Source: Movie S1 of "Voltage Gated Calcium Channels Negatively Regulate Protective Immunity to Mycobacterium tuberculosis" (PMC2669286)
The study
The authors block L-type or R-type voltage gated calcium channels in mouse dendritic cells, macrophages and human blood cells, and test what this does to calcium and to responses to Mycobacterium tuberculosis.

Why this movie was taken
It is the comparison case without channel-blocking antibody; two companion movies show cells treated with anti-L-type or anti-R-type antibody. The cells are dendritic cells grown from BALB/c mouse bone marrow with CFP-10, a M. tuberculosis protein (not a fluorescent protein). They are loaded with the calcium dye Fluo-3-AM (green, brighter when calcium rises). Live laser-scanning confocal, 60× objective, single panel, one frame every 2 s. M. tuberculosis whole cell lysate (10 µg/ml) was added at recorded frame 15 (30 s). The movie shows recorded frames 7–55, so addition should fall near movie frame 9 and the clip spans about 96 s. No clock or scale bar is visible; scale not given.

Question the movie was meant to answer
Does Fluo-3 signal change in these cells after the lysate is added, and if so when, in which cells and by how much?

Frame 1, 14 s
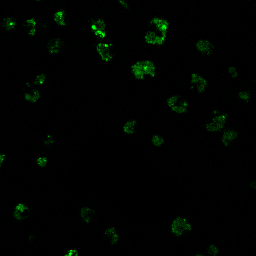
These are dendritic cells grown from mouse marrow with CFP-10, antigen-presenting cells that detect microbial products through surface receptors and can use calcium as an early signal. In resting immune cells generally, pumps hold cytosolic calcium near 100 nM, far below the level outside or in the endoplasmic reticulum. Stimulation can raise it by store release, store-operated entry or, as this study asks, entry through L- or R-type voltage gated channels, although these cells do not normally fire action potentials. M. tuberculosis lysate, carrying many receptor ligands at once, will test that response with the channels unblocked.

At 14 s the cells are about 16 s from lysate addition, so this is the baseline. Roughly thirty scattered, mostly rounded cells show low to moderate Fluo-3 signal, with a few brighter ones. Because Fluo-3 is a single-wavelength dye, those differences may reflect dye loading, cell thickness or focal plane as much as resting calcium, so each cell must be compared with itself. Within cells the signal is patchy: dark hollows are probably nuclei or vacuoles that hold little dye, and bright spots may be dye trapped in organelles rather than local calcium release. Two sharp-edged areas, a large one below the centre and a small round one at the right, are recorded much more weakly than the rest, noise included, so the apparently dim cell in the small one need not have low dye or calcium. One frame cannot show whether any cell is already oscillating.

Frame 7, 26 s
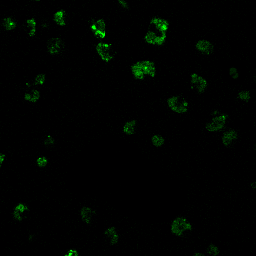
The cells are holding calcium steady just before stimulation: over these 12 s no dendritic cell shows a sustained Fluo-3 rise, a transient or a wave, and the lysate is still due about 4 s from now. Pumps and leaks are probably in balance, with little net entry through any channel, though a constant signal cannot show which channels are closed. Slow oscillations, with periods longer than this window, and events shorter than the 2 s sampling could still be missed.

The bright spots keep their positions and relative strength throughout. Local release events in other cells usually fade within about a second, so this persistence supports dye concentrated in organelles, or fixed differences in dye content, over repeated calcium puffs. A few cells look marginally dimmer, which bleaching or a small focus change would explain as well as falling calcium. This gives each cell a usable, nearly flat baseline.

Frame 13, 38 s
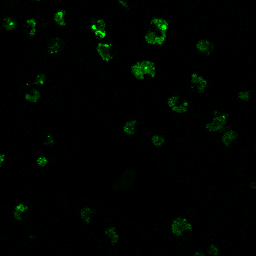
The attached dendritic cells have not raised calcium in the first 8 s or so after the nominal lysate addition: their Fluo-3 signal stays within a few per cent of baseline, with the same bright spots and dark hollows. That is not yet a failure to respond, because the lysate must mix and reach receptors, and in immune cells generally, store release through phospholipase C and IP3 often lags by seconds to tens of seconds.

The cells were probably disturbed by the addition at about 28 s. The background between them jumps by about half then and nearly doubles by 34 s, as dye-bearing or fluorescent fluid might do. In the same step two cells vanish, one at the field's edge and one in the small weakly recorded area, which is why the second looked dim. Abrupt, complete loss suggests detachment rather than falling calcium. A barely visible cell in the upper left cluster also drops out at 28 s and only partly returns, more likely by moving in focus.

An elongated body appears below the centre at 34 s, reaches full strength by 36 s and then holds still. It lies in the large weakly recorded area, so it only looks faint: allowing for the roughly four- to fivefold reduction, it is about as bright as many attached cells. Nothing was visible there before, so arrival from above is more likely than a calcium rise in a resident cell.

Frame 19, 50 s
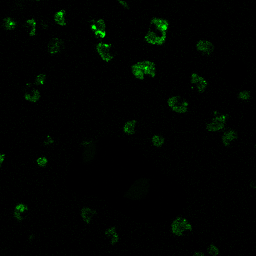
The attached dendritic cells still hold calcium near baseline about 20 s after the nominal lysate addition: none shows a sustained Fluo-3 rise or a wave, and bright spots and dark hollows stay in place. Any store release or channel entry is therefore too small, brief or local to stand out, or has not begun. Mixing, receptor binding and IP3 production could still account for the delay.

The elongated body below the centre is now moving: it glides about half its own length from its 38 s position, mostly after about 44 s, at constant strength, while its attached neighbours stay put. It is probably a loosely attached or floating cell, or a clump of dye-bearing material, so its appearance is poor evidence for calcium entry.

A second body emerges to its upper left at 48–50 s. Its upper edge looks brighter because that part lies outside the weakly recorded area, which means the rest is also reduced in strength. It could be another cell or clump drifting into focus, or a cell beginning to raise calcium. Arrival is more likely, because a resting cell loaded like its neighbours should have been faintly visible there before.

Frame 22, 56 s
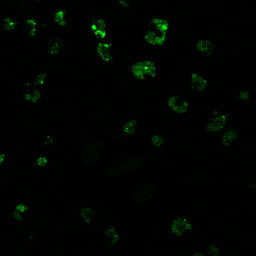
The attached dendritic cells remain near their calcium baseline about 26 s after the nominal lysate addition. Most vary only by a few per cent, and bright spots and dark hollows persist even in the brightest cells, though a few large ones have begun a slow dimming. Receptor signalling may have begun, but it has not produced a visible whole-cell rise through store release or channel entry.

The second body broadens and loses its brighter upper edge as it slides fully into the weakly recorded area, while a third, longer body emerges between the other two at 54 s and nearly doubles in outline by 56 s. All three have similar strength, and the first keeps drifting. Allowing for the reduced recording, they are about as bright as many attached cells, and the third is longer than any attached cell. Their clustering, growth from one edge and movement suggest loosely attached cells or clumps settling into the focal plane. A calcium rise in previously invisible, weakly loaded cells remains possible, but it would not explain the movement.

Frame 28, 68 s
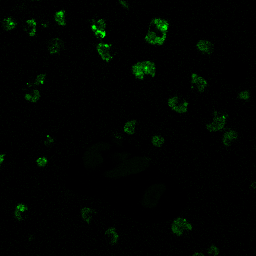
About 38 s after the nominal lysate addition, the attached dendritic cells still show no large whole-cell Fluo-3 rise. A fast, large store release like that evoked by chemokines or ATP in other immune cells, which usually starts within seconds to tens of seconds, is becoming less likely here. The companion recordings make that silence more telling: with L- or R-type channels bound by antibody, most cells given the same dye and lysate brighten about two- to threefold, starting some 2–26 s after addition. The dye can therefore report a large rise in such cells. A slower or smaller channel-dependent entry remains possible here, and a modest cytosolic rise could hide beneath organelle-trapped dye.

Most cells are a few per cent dimmer than at baseline, as bleaching or slight focus drift would cause. The clearest exception is a very dim cell in the upper left cluster: a small speckle in it has brightened slowly in place since about 50 s and is now about 1.7 times its baseline. The speckle just below the central small cell is different: it is the edge of another small body lying across the border of the weakly recorded area.

Of the three larger bodies only the first, lower one keeps gliding; the other two have almost stopped. None brightens, which fits arrival and drift better than calcium signalling.

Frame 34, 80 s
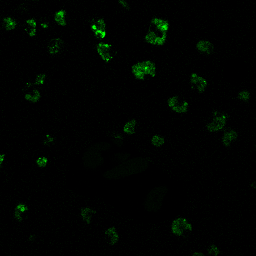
Most attached dendritic cells are at or slightly below their calcium baseline about 50 s after the nominal lysate addition, with no large Fluo-3 rise or wave. Even the brightest cells keep the same bright spots and dark hollows. If receptors have engaged, any net calcium entry or store release is probably being matched by pumps, or is too small for this patchily loaded dye to show.

The strongest local change is the speckle in the very dim small cell of the upper left cluster, which has climbed to about four times its baseline and roughly doubled its area without moving. Four small cells on the same side of the field, including the one at the cluster's outer edge and a round one lower down, are each about 10% above baseline. A weak, slow calcium rise in these cells is possible. Their close neighbours dim over the same period, so a simple tilt of the field does not explain the pattern; individual cells spreading or shifting in depth could. The cell at the cluster's outer edge grows in outline while its brightest spots weaken, which favours such a change of shape or focus there.

The three larger bodies lose a little more strength, and the lower one continues away from the others, which stay put. That fits loose material drifting and bleaching better than calcium signalling.

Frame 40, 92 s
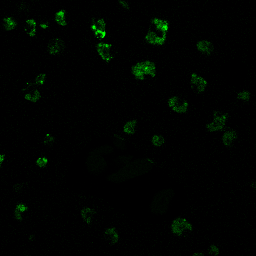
The dendritic cells remain without a large calcium response about 62 s after the nominal lysate addition. Most have dimmed by several per cent, including some of the largest and brightest, with no preceding peak, spreading wave or synchronous transient. With the channels unblocked, these cells have not produced the large rise within the first minute that most antibody-treated cells show in the companion recordings.

Two small cells on the left, one at the outer edge of the upper left cluster and a round one lower down, now stand about 15% above their own baselines. They are the best candidates for a slow, weak whole-cell rise, though changes in shape or depth could do the same.

The upper left speckle has reached about five times its baseline and is levelling off. It stays small and star-like without filling a cell body, so a process or organelle coming into focus is at least as likely as rising cytosolic calcium. A very faint object near the lower left becomes just visible, probably also through movement into focus.

The three larger bodies now shift together. The bright streak at one tip of the middle body is the part that extends beyond the weakly recorded area; it shows how bright the body really is, rather than separate material.

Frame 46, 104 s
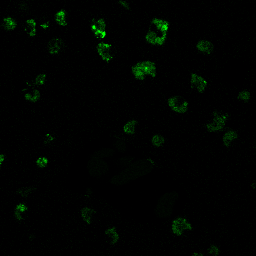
The attached dendritic cells still show no large Fluo-3 rise, wave or shared transient about 74 s after the nominal lysate addition. Most are now roughly 10% below baseline, while dark hollows and most bright spots persist. Slow bleaching or slight defocus probably explains this better than active calcium removal, since no cell showed a preceding peak. A small, slow entry through voltage gated channels could be partly masked by such loss. The two small cells on the left, now about 17% above baseline, are the only ones still clearly holding against it, a change far below the two- to threefold rises in the companion recordings.

The upper left speckle spreads only a little and has levelled off, so it remains a local, ambiguous candidate.

The very faint object near the lower left brightens to about 98 s, then broadens, shifts and begins to fade while the three larger bodies shift in roughly the same direction. It now looks more like loose material carried by the fluid, though a floating cell is possible. Its visibility is therefore poor evidence for a calcium response.

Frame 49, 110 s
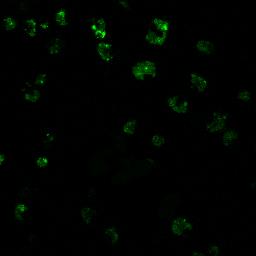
The dendritic cells end the recording without a large calcium response, about 80 s after the nominal lysate addition. Most are about 10% below baseline, and none shows a wave or shared transient. One spot in a ring-shaped cell right of centre stands out at 108 s and recedes by 110 s, which is within the flicker and not evidence of local calcium release. The upper left speckle holds its plateau, and two small cells on the left stay 17–19% above baseline; both are weak candidates, since focus or shape could account for them.

Lysate with channels unblocked therefore evokes no large calcium rise in any attached cell within this window. In the companion recordings, blocking either channel type is accompanied by a two- to threefold rise in most cells, consistent with the channels restraining rather than supplying the response, although different cells are being compared. Later work from the same laboratory reports the same direction in infected cells (PMC4010530). Weak early signalling or tight pumping could also contribute to the quiet, and the movie cannot separate these.

The larger bodies below the centre still shift slightly and the lower left one fades, as loose material would.

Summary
Dendritic cells keep cytosolic calcium low by pumping it out or into stores. Microbial ligands can raise it through store release, store-operated entry or, as this study tests, L- or R-type channels. Here these CFP-10-grown cells met M. tuberculosis lysate with those channels unblocked.

From 14 to 26 s the attached cells held a nearly flat Fluo-3 baseline. At 28 s the background between cells jumped and two cells disappeared, probably through detachment as the lysate went in. From then to 110 s no attached cell showed a large whole-cell rise, spreading wave or shared transient. Most dimmed slowly, by about 10%, probably through bleaching or focus drift. Two small cells on the left crept up by 17–19%, and a speckle in a very dim cell of the upper left cluster brightened about fivefold between about 50 and 90 s, then levelled off. Large bodies appeared below the centre from 34 s and drifted, as floating cells or clumps would. They look faint only because that area is recorded at roughly a quarter to a fifth of the strength of the rest. Channels restraining the response, strong pumping or weak signalling could each explain the quiet.

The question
The movie answers this largely: no attached dendritic cell rises by as much as 30% in the 80 s after nominal addition. The only whole-cell candidates are the two left-side cells, above baseline by about 10% at 80 s and 17–19% at the end; the upper left speckle is local. Focus or shape change could explain all three. The companion movies supply the positive comparison: with the same dye and lysate, 8 of 9 cells treated with anti-L-type and 9 of 11 treated with anti-R-type antibody rise, mostly two- to threefold, beginning about 2–26 s and 12–18 s after nominal addition. A response of that size would have been obvious here among the attached cells. A small rise could still be masked by bleaching or organelle-trapped dye, and a later one falls outside the clip. Cells in the weakly recorded areas cannot be judged on the same scale. The comparison fits the same laboratory's later statement that inhibiting either channel increases calcium influx on infection (PMC4010530), but one field per condition does not establish the mechanism.

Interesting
First, many cells keep dark hollows and fixed bright spots, sometimes forming rings or crescents, whereas the cells in the companion movies look smoother. The hollows may be nuclei or large vacuoles, and the spots dye trapped in organelles. The persistence is clear, but its cause is only moderately certain. Nuclear, lysosomal and mitochondrial markers, plus ionophore with calcium and then EGTA, would show where the dye sits and how far it reports cytosolic calcium.

Second, the upper left speckle could be a cell process moving into focus, dye entering a compartment, or a slow local calcium signal. It dropped out for one frame at 28 s, which suggests it is sensitive to focus. My confidence in a calcium signal is low. Z-stacks with a calcium-insensitive dye, or a ratiometric dye such as Fura-2, would separate these.

Third, the drifting bodies below the centre, some longer than the attached cells, appear within seconds of addition inside a sharp-edged area whose signal and noise are both reduced. A second such area surrounds one of the cells that vanished. Where a body crosses the edge it is about five times brighter, so these may be ordinary dye-loaded cells, or clumps. Their movement is clear; their identity, and the reason for the reduced areas, are not. The unprocessed recording would settle their true brightness; vehicle alone, lysate imaged without cells, and a membrane and viability stain would settle what they are.

